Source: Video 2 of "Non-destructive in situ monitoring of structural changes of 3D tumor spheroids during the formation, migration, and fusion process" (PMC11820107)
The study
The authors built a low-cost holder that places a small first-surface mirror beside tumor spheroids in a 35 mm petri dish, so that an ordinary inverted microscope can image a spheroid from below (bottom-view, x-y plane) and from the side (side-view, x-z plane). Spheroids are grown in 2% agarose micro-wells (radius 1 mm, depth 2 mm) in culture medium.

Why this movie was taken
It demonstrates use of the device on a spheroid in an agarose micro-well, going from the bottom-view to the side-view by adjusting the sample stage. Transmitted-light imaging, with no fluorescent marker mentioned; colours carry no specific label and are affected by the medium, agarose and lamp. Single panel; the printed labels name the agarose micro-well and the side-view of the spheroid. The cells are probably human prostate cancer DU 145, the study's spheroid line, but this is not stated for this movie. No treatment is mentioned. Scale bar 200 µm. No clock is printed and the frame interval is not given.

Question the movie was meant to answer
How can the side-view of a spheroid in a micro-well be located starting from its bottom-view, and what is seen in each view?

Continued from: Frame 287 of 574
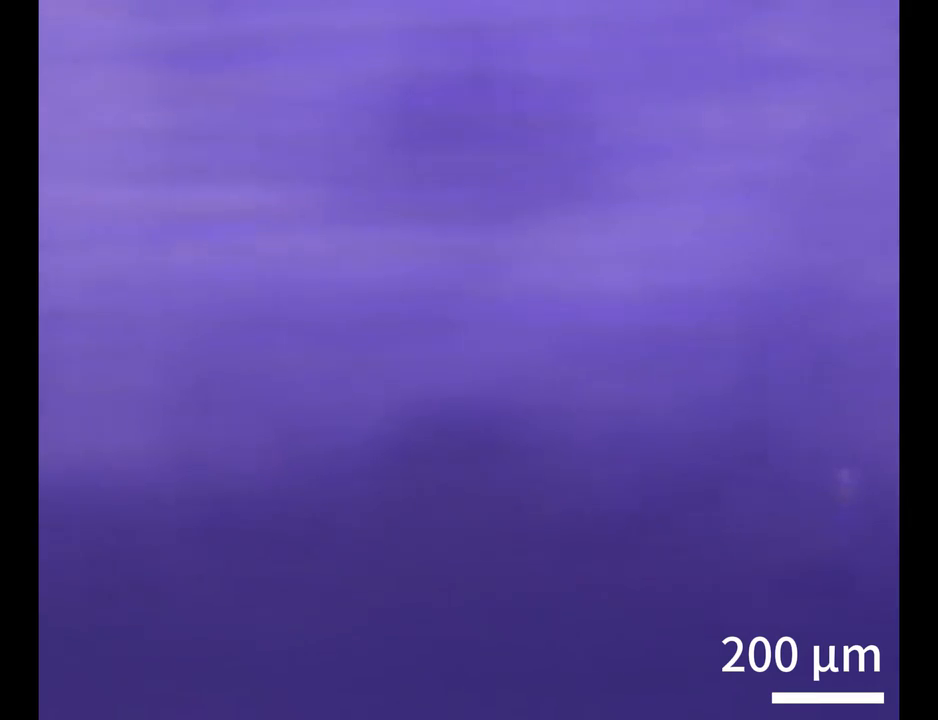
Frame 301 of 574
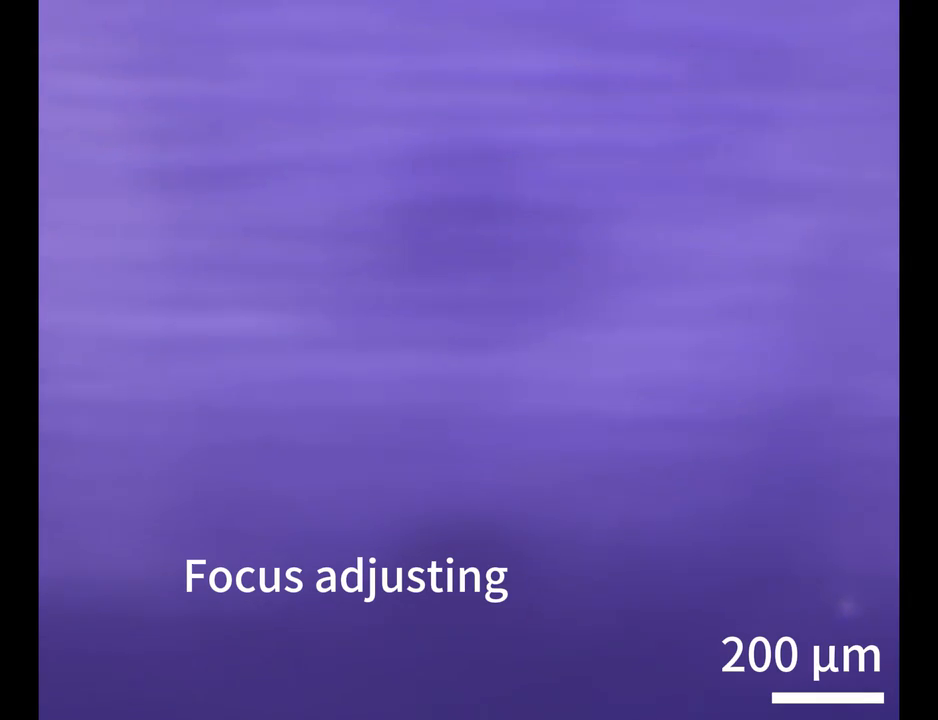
The spheroid still cannot be identified, but the aggregate's possible silhouettes are now being carried passively as the side view is sought. The broad patch, the low mound and the small speck all shift the same way, the speck by roughly 225 µm and the mound by about 180 µm, mostly in two jumps between successive pictures. Such a shared shift fits platform movement, not cells migrating or a spheroid rolling, and it suggests that patch and mound belong to one mirrored scene. The new label says that focus is being adjusted too, which could account for the unequal distances; the fine streaks sharpen, soften and partly return.

The mound briefly stands out as a rounded, darker body within the dark zone, as an opaque spheroid resting on agarose might, while the patch lets more light through. Defocus spreads light into any silhouette, however, so this contrast cannot separate tissue from gel or holder. Surface cells coming into focus would settle the question.

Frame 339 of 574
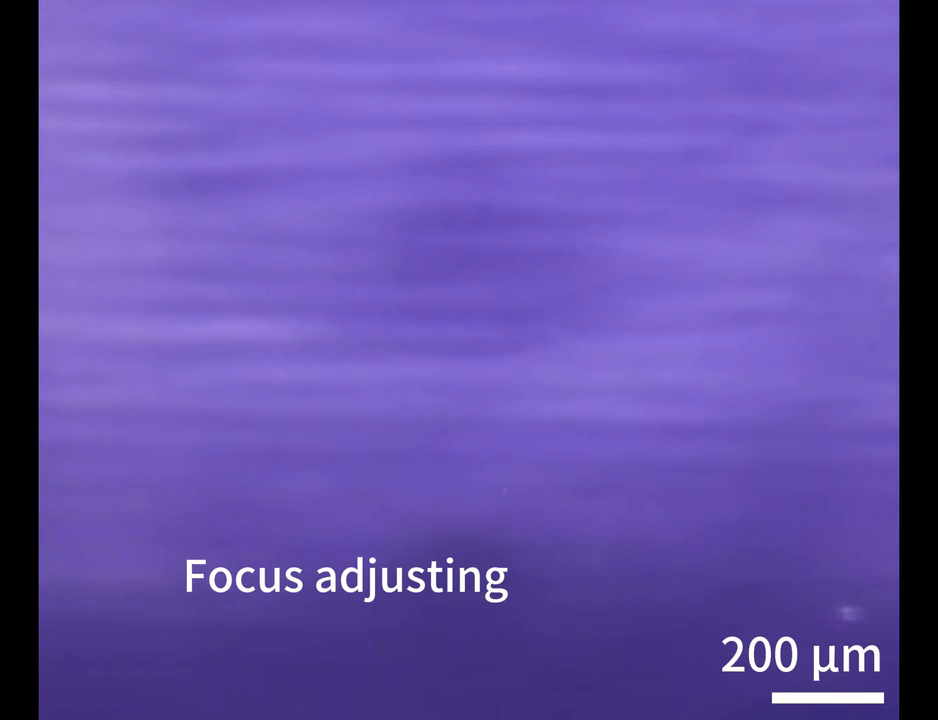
The spheroid still cannot be identified, and no cell surface has come into focus. The fine streaks and the small speck sharpen early in the interval and then hold, while the broad patch and the low mound stay blurred and nearly in place. The focal plane has therefore moved closer to the streaks and speck, and if either silhouette is the spheroid, it probably lies at another depth along the mirrored light path.

The streaks should not be read as tissue. They run nearly parallel for hundreds of micrometres, unlike the granular layer of rounded cells seen from below, and agarose has no aligned fibres comparable to a collagen matrix. They are more likely marks on a gel face, or on the mirror or holder.

Such a surface could lie between the mirror and the cells, since side-view light must cross the gel. Whether the aggregate kept its shape and contact with the well floor remains unknown.

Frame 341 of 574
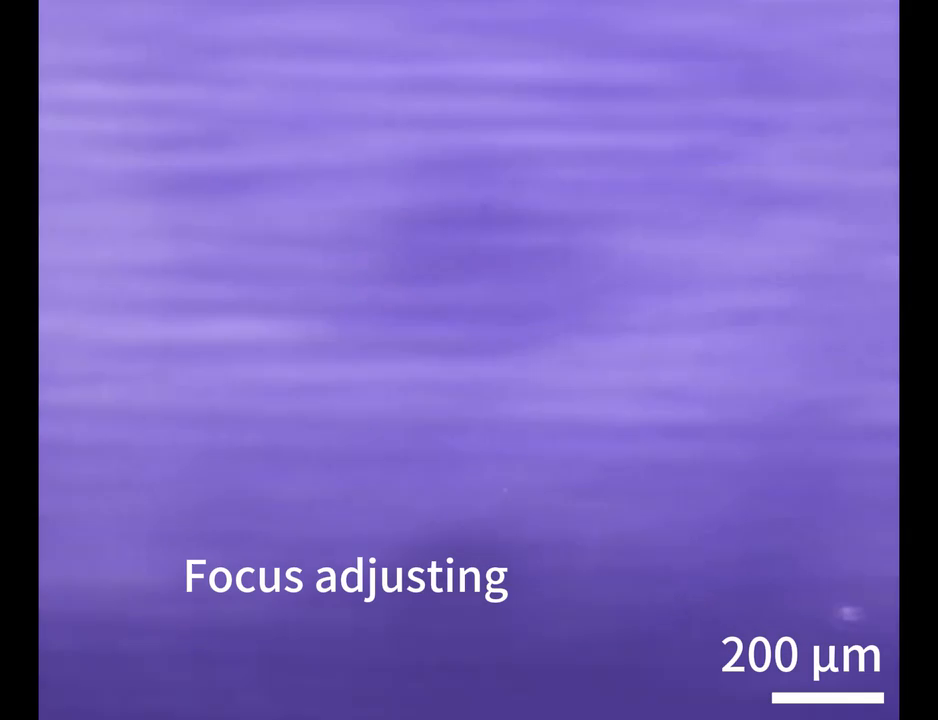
The spheroid still cannot be identified, and nothing visibly changed in the scene that may contain it. The whole field brightens within two frames while the streaks, broad patch, low mound and small speck keep their places and sharpness, so the lamp or camera exposure was probably raised, with no sign of a focus or platform move. Tumor cells could not become more transparent across an entire field this fast, and the gel and medium brighten along with everything else.

The extra light does not help decide which silhouette, if either, is the aggregate. Patch and mound brighten roughly in step with their surroundings, as living tissue, agarose or holder all would, because more light leaves the fraction each one transmits unchanged. Recognising the spheroid still depends on bringing its granular layer of surface cells into focus.

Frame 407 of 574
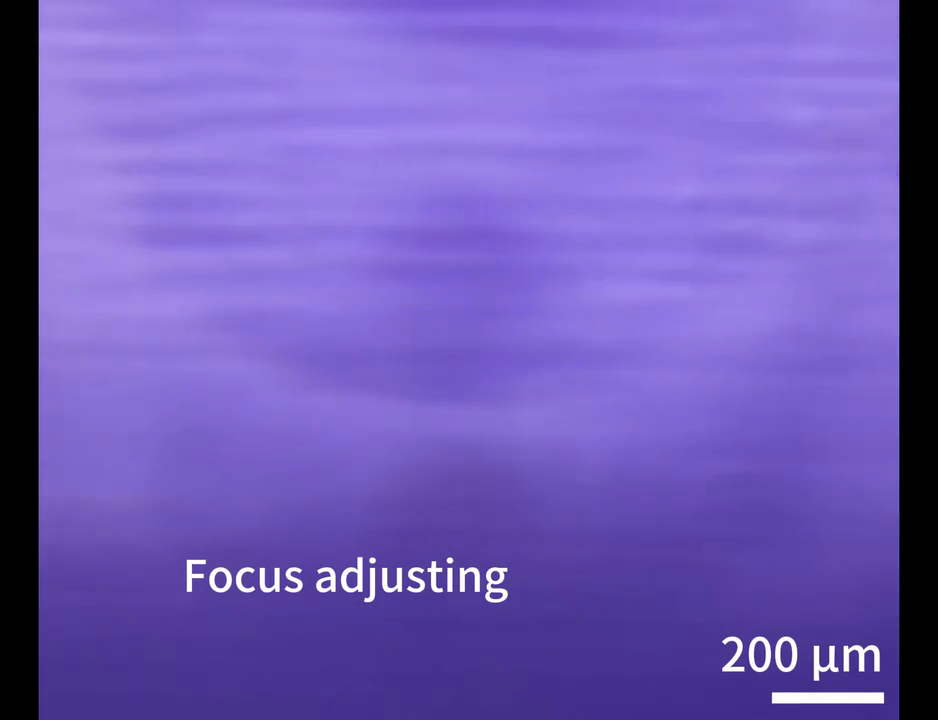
The spheroid has probably come into recognisable, though still blurred, side view, lying in the curved bottom of its agarose well. The scene holds still for most of the interval. Then the streaks abruptly dissolve and a bowl-like curve about 1 mm across emerges, similar in width to the floor seen from below, cradling a darker, rounded body roughly 250–300 µm wide, near the spheroid's 330 µm. The streaks return and hide the bowl, then the bowl reappears, so focus is being rocked back and forth.

If the curve is the well bottom, the floor is concave and would funnel settling cells together, so weak sticking or a gentle slope would have to explain why the small cluster stayed apart.

The mound and patch also draw closer together as the focus changes, as two defocused images of one body could; the mound may instead be a reflection or lie at another depth. Another blurred dark patch enters high above the bowl. No surface cells are resolved, so the spheroid's height and contact remain unmeasured.

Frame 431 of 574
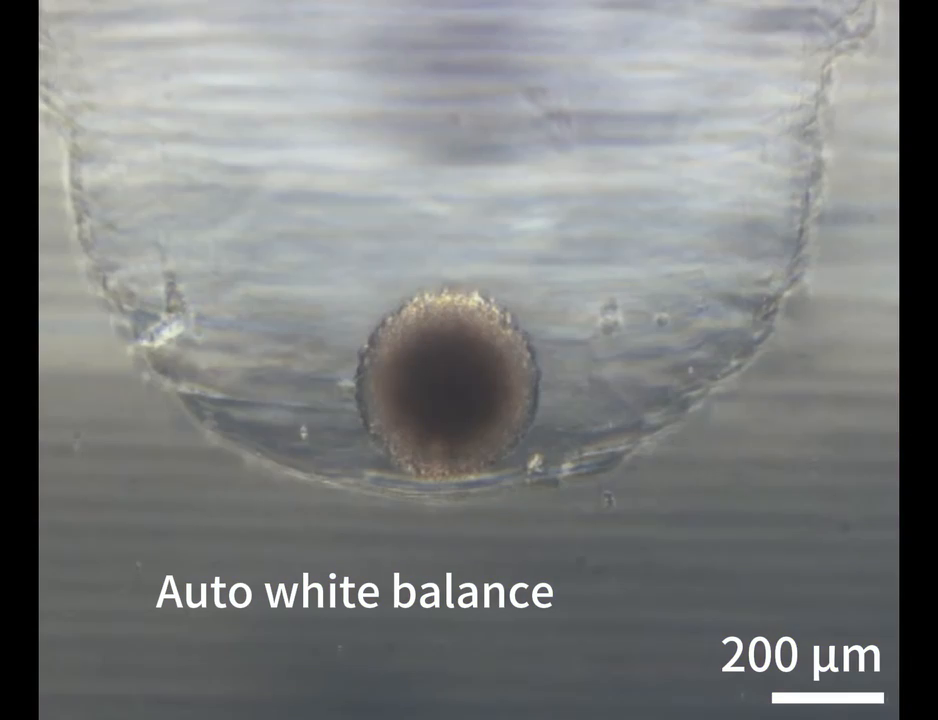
The spheroid is now clearly in side view, and it is nearly a true sphere: about 340 µm tall and 330 µm wide, matching its bottom-view outline. Its cells have rounded up together instead of sagging or spreading. Its underside meets the agarose over only a narrow region, with no cells spreading along the gel, which supports weak adhesion, though sticking there cannot be excluded.

The granular surface cells sharpen as the patch and mound merge into this one body, so both were probably defocused images of it. The second blurred patch still hangs above and never sharpens; it may be an object in another plane, such as a spheroid in a neighbouring well, or a reflection. The following colour change is camera white balance.

The well floor is plainly concave, so such a bowl would funnel settling cells together. The small cluster is not seen, probably because the spheroid hides it: from below the two lined up along the shift direction, which should now be the line of sight.

The core is dark from the side too, with a translucent rim all round, as a thick sphere should be; hypoxia or necrosis remains untested.

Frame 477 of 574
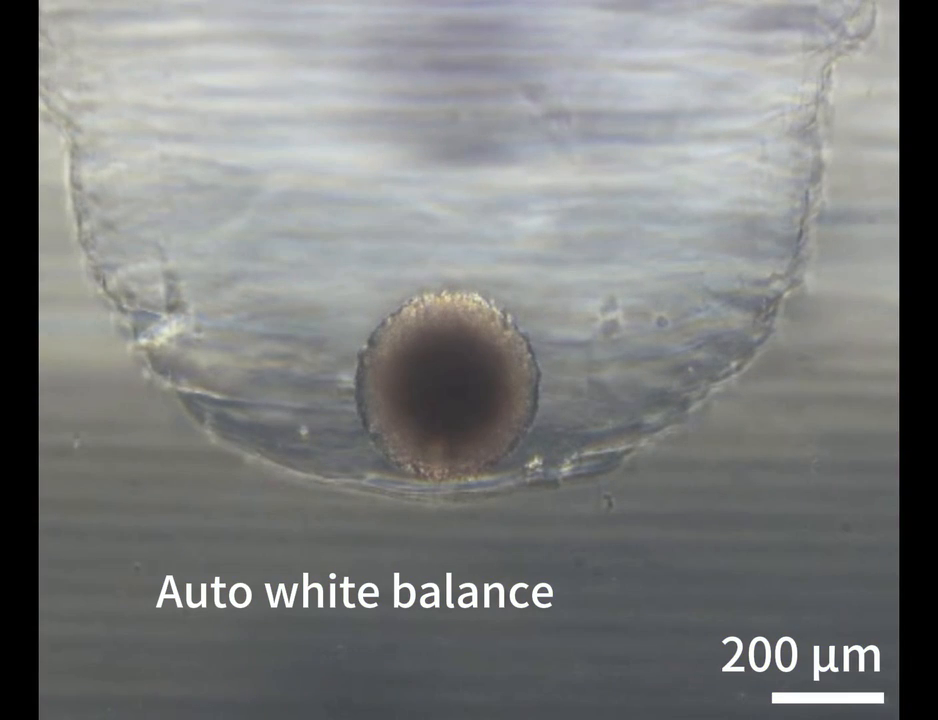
The spheroid did not visibly change: its round profile, granular surface cells and narrow contact with the agarose all hold. The nearly spherical aggregate neither rolls nor settles further, so it is at mechanical rest after the move.

It looks close to the lowest point of the bowl, although from below it lay about 230 µm off-centre. The two views agree if that offset runs along the mirror's line of sight. Several small bodies on the well wall keep nearly the same sideways distances from the spheroid as similar ones did from below, to within about 20 µm, and its underside sits roughly 20 µm above the bowl's lowest outline. It therefore probably did not roll sideways while out of view, and rests a little way up the slope, held by light adhesion or friction.

Medium surrounds most of its surface, and agarose is known to let oxygen and small nutrients diffuse through, so supply probably reaches its cells from nearly all sides. The roughly central dark core fits this symmetry, but a sphere's thickness alone would also produce it.

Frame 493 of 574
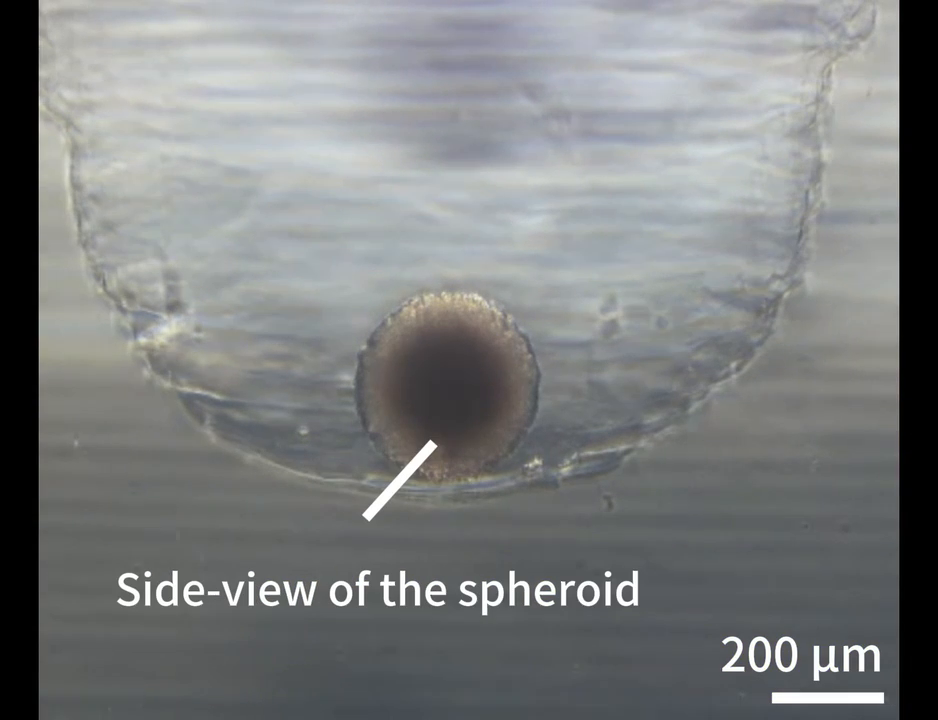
The spheroid did not visibly change: its profile, granular surface cells and narrow footing on the agarose all hold, and the new label confirms that this body is the spheroid seen from the side. Its continued stillness fits a resting aggregate, over a time probably too short for cells to rearrange.

With its height known, the spheroid's size can be estimated in three dimensions. A nearly spherical body about 330–340 µm across holds roughly 0.02 mm³ of tissue. If its cells average 2,000–4,000 µm³, a typical range for tumor cells, and are tightly packed, that is about 5,000–10,000 cells. The bottom view alone would have overestimated this for a flattened aggregate; here the sphere assumption holds well.

The flank bump seen from below stood at right angles to the shift, so it should show in this profile. Only a slight point marks that flank. It may be the same bump, less distinct from this side, but the bump could also have come off during the unseen move.

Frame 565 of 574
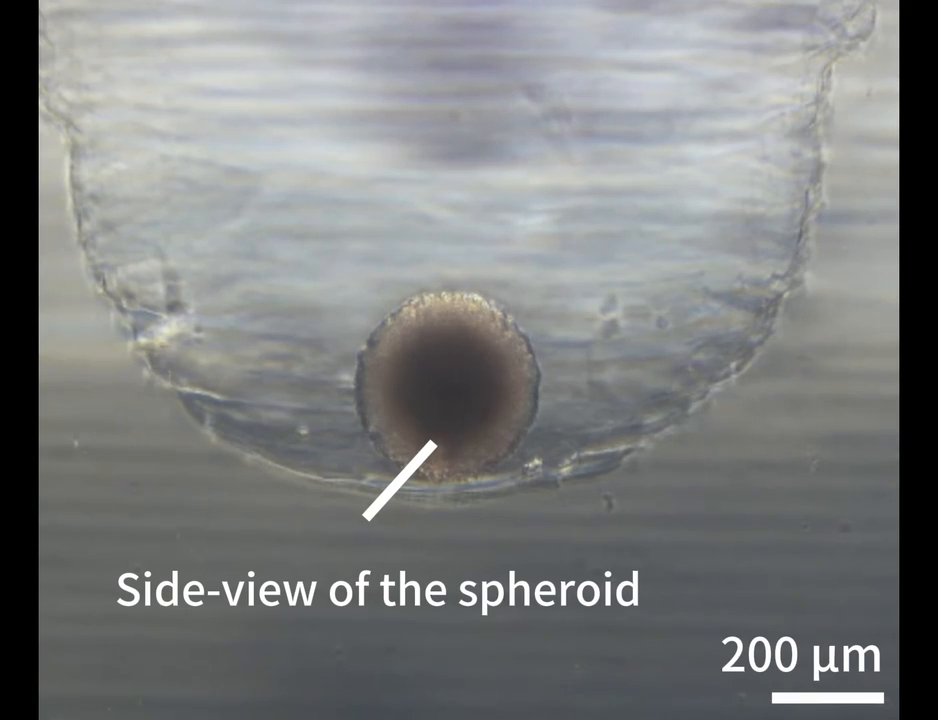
The spheroid did not visibly change: its profile, granular surface cells and narrow footing on the agarose all hold, with no cell shed or spreading. The stillness still fits an aggregate at rest over a time too short for growth or remodelling.

The steady view lets the dark core be weighed against known spheroid physiology. Darkening becomes strong only about 60 µm beneath the surface cells, and does so at a similar depth on both flanks. Oxygen diffusion limits are typically 100–200 µm (PMC3899881), which would favour light lost through many cell layers. If these are DU 145 cells, though, the spheroid is near the size that matters: in one study their spheroids had a proliferating rim about 60 µm thick and first showed central necrosis at about 350 µm (PMC2223507). Thickness surely contributes, but a quiescent, hypoxic or early necrotic centre is quite possible.

Together, the two views show a cohesive, nearly spherical tumor aggregate resting in a concave well. They cannot show whether its inner cells are alive or dividing, which would need viability, hypoxia or proliferation markers.

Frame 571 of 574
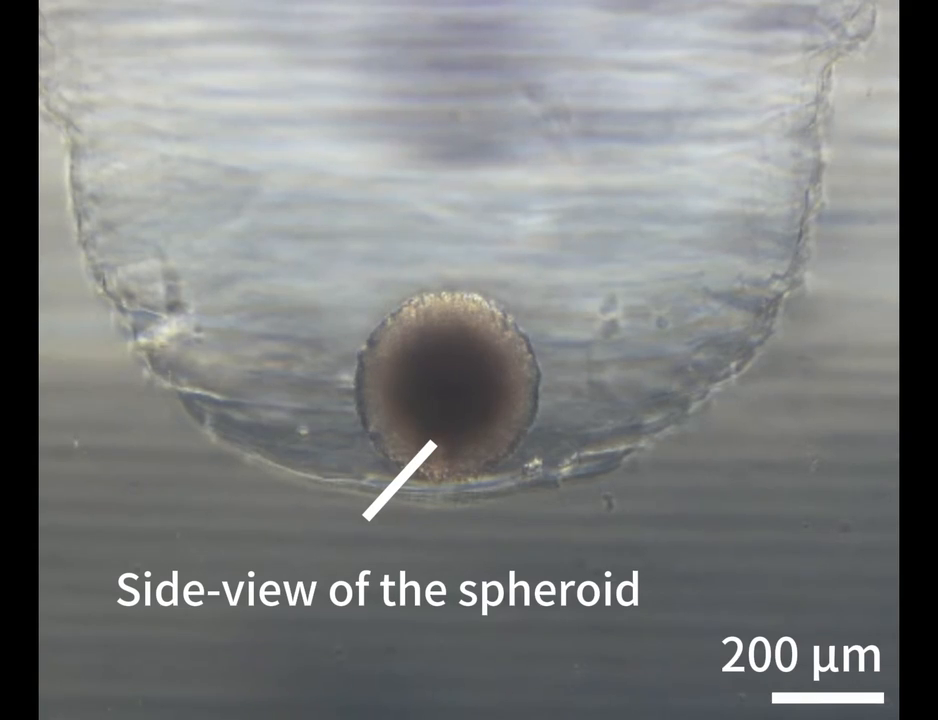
The spheroid did not visibly change: its round profile, granular surface cells and narrow footing on the agarose all hold to the end, and the small bodies beside it stay put. The aggregate remains at mechanical rest, over too short a time to show growth, compaction or fusion.

Resisting its own weight is a weak test of this spheroid's cohesion. Colorectal tumor spheroids measured 1.02–1.05 g/ml (PMC7281630), only a few per cent denser than medium, so a body this size would press on the gel with roughly 4–8 nN. Surface tensions of 0.1–50 mN/m, measured in tumor spheroids (PMC13684131), would overwhelm that load. The near-spherical shape therefore shows mainly that the cells have had time to round up together and gained little grip on the agarose; in the study's own formation movie a DU 145 aggregate is still wider than tall after three days. How strongly they cohere would need a compression or fusion test.

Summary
The tumor cells form one cohesive spheroid because they bind one another and gain little grip on agarose, known from other spheroid work to be non-adhesive. From below (frames 1–205), its cells hold a nearly circular outline about 330 µm across, with a granular rim, a dark centre and a separate cluster of about 75 µm. From frame 206 the platform carries well, spheroid and cluster together passively, so this is not migration. The spheroid then leaves the direct view. By frame 253 a very dim scene, probably already the mirrored one, has replaced it, and it brightens at frame 269. Only blurred silhouettes are visible during focusing (frames 294–420). By frame 431 the side view shows a body about 340 µm tall, almost a sphere, touching the curved agarose over a narrow region. It stays at rest through frame 571. No growth, compaction or fusion is seen, probably because the recording is too short. Neither view shows whether the core is alive, hypoxic or necrotic.

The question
The movie answers this clearly in outline. The operator brings the spheroid into the bottom view (frames 1–205), shifts the platform in the arrowed direction (label from about frame 121, motion from frame 206), then refocuses (label from about frame 294) until surface cells sharpen by frame 431, with white balance labelled from about frame 422; frames 493–571 label the result. Lighting or exposure also seems to be raised (frames 269 and 341). The bottom view gives the x-y outline and the neighbouring cluster; the side view adds height, contact with the gel and the concave well. Small bodies keep their sideways distances from the spheroid in both views, so the views can be matched. The practical details are only partly answered: the mirror is never identifiable, and the full travel distance and focus change are not shown.

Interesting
1. A satellite cluster stays about 75 µm from the spheroid, although a concave well should gather cells. In similar agarose wells, DU 145 satellites often fused with the parent within about a day, while others stayed apart for two days (PMC10419262). Weak sticking, poor viability or late aggregation could explain the gap here. The separation seen from below is certain, its cause unknown; in the side view the cluster is probably hidden behind the spheroid. Live/dead staining and time-lapse over days would test whether it fuses.

2. The spheroid lies roughly 230 µm from the apparent floor centre, along the shift direction, yet looks close to the lowest point from the side. The offset is probably hidden along the line of sight: sideways distances to several wall fragments agree between views within about 20 µm, and the underside sits roughly 20 µm above the bowl's lowest outline. My confidence is moderate. Light adhesion or friction would then hold it on a gentle slope. Imaging from a second side and gently tilting the dish would test this.

3. The core darkens strongly about 60 µm beneath the surface in both views. Thickness alone would darken a uniform sphere, but how much it explains depends on stray light and on how the camera records brightness. If the cells are DU 145, the size is close to the 350 µm at which central necrosis first appeared in one study, beneath a proliferating rim of about 60 µm (PMC2223507), so a quiescent, hypoxic or dying centre is quite possible. Sections stained with pimonidazole, Ki-67 and cleaved caspase-3, compared with a calibrated uniform-sphere light model, would test this.

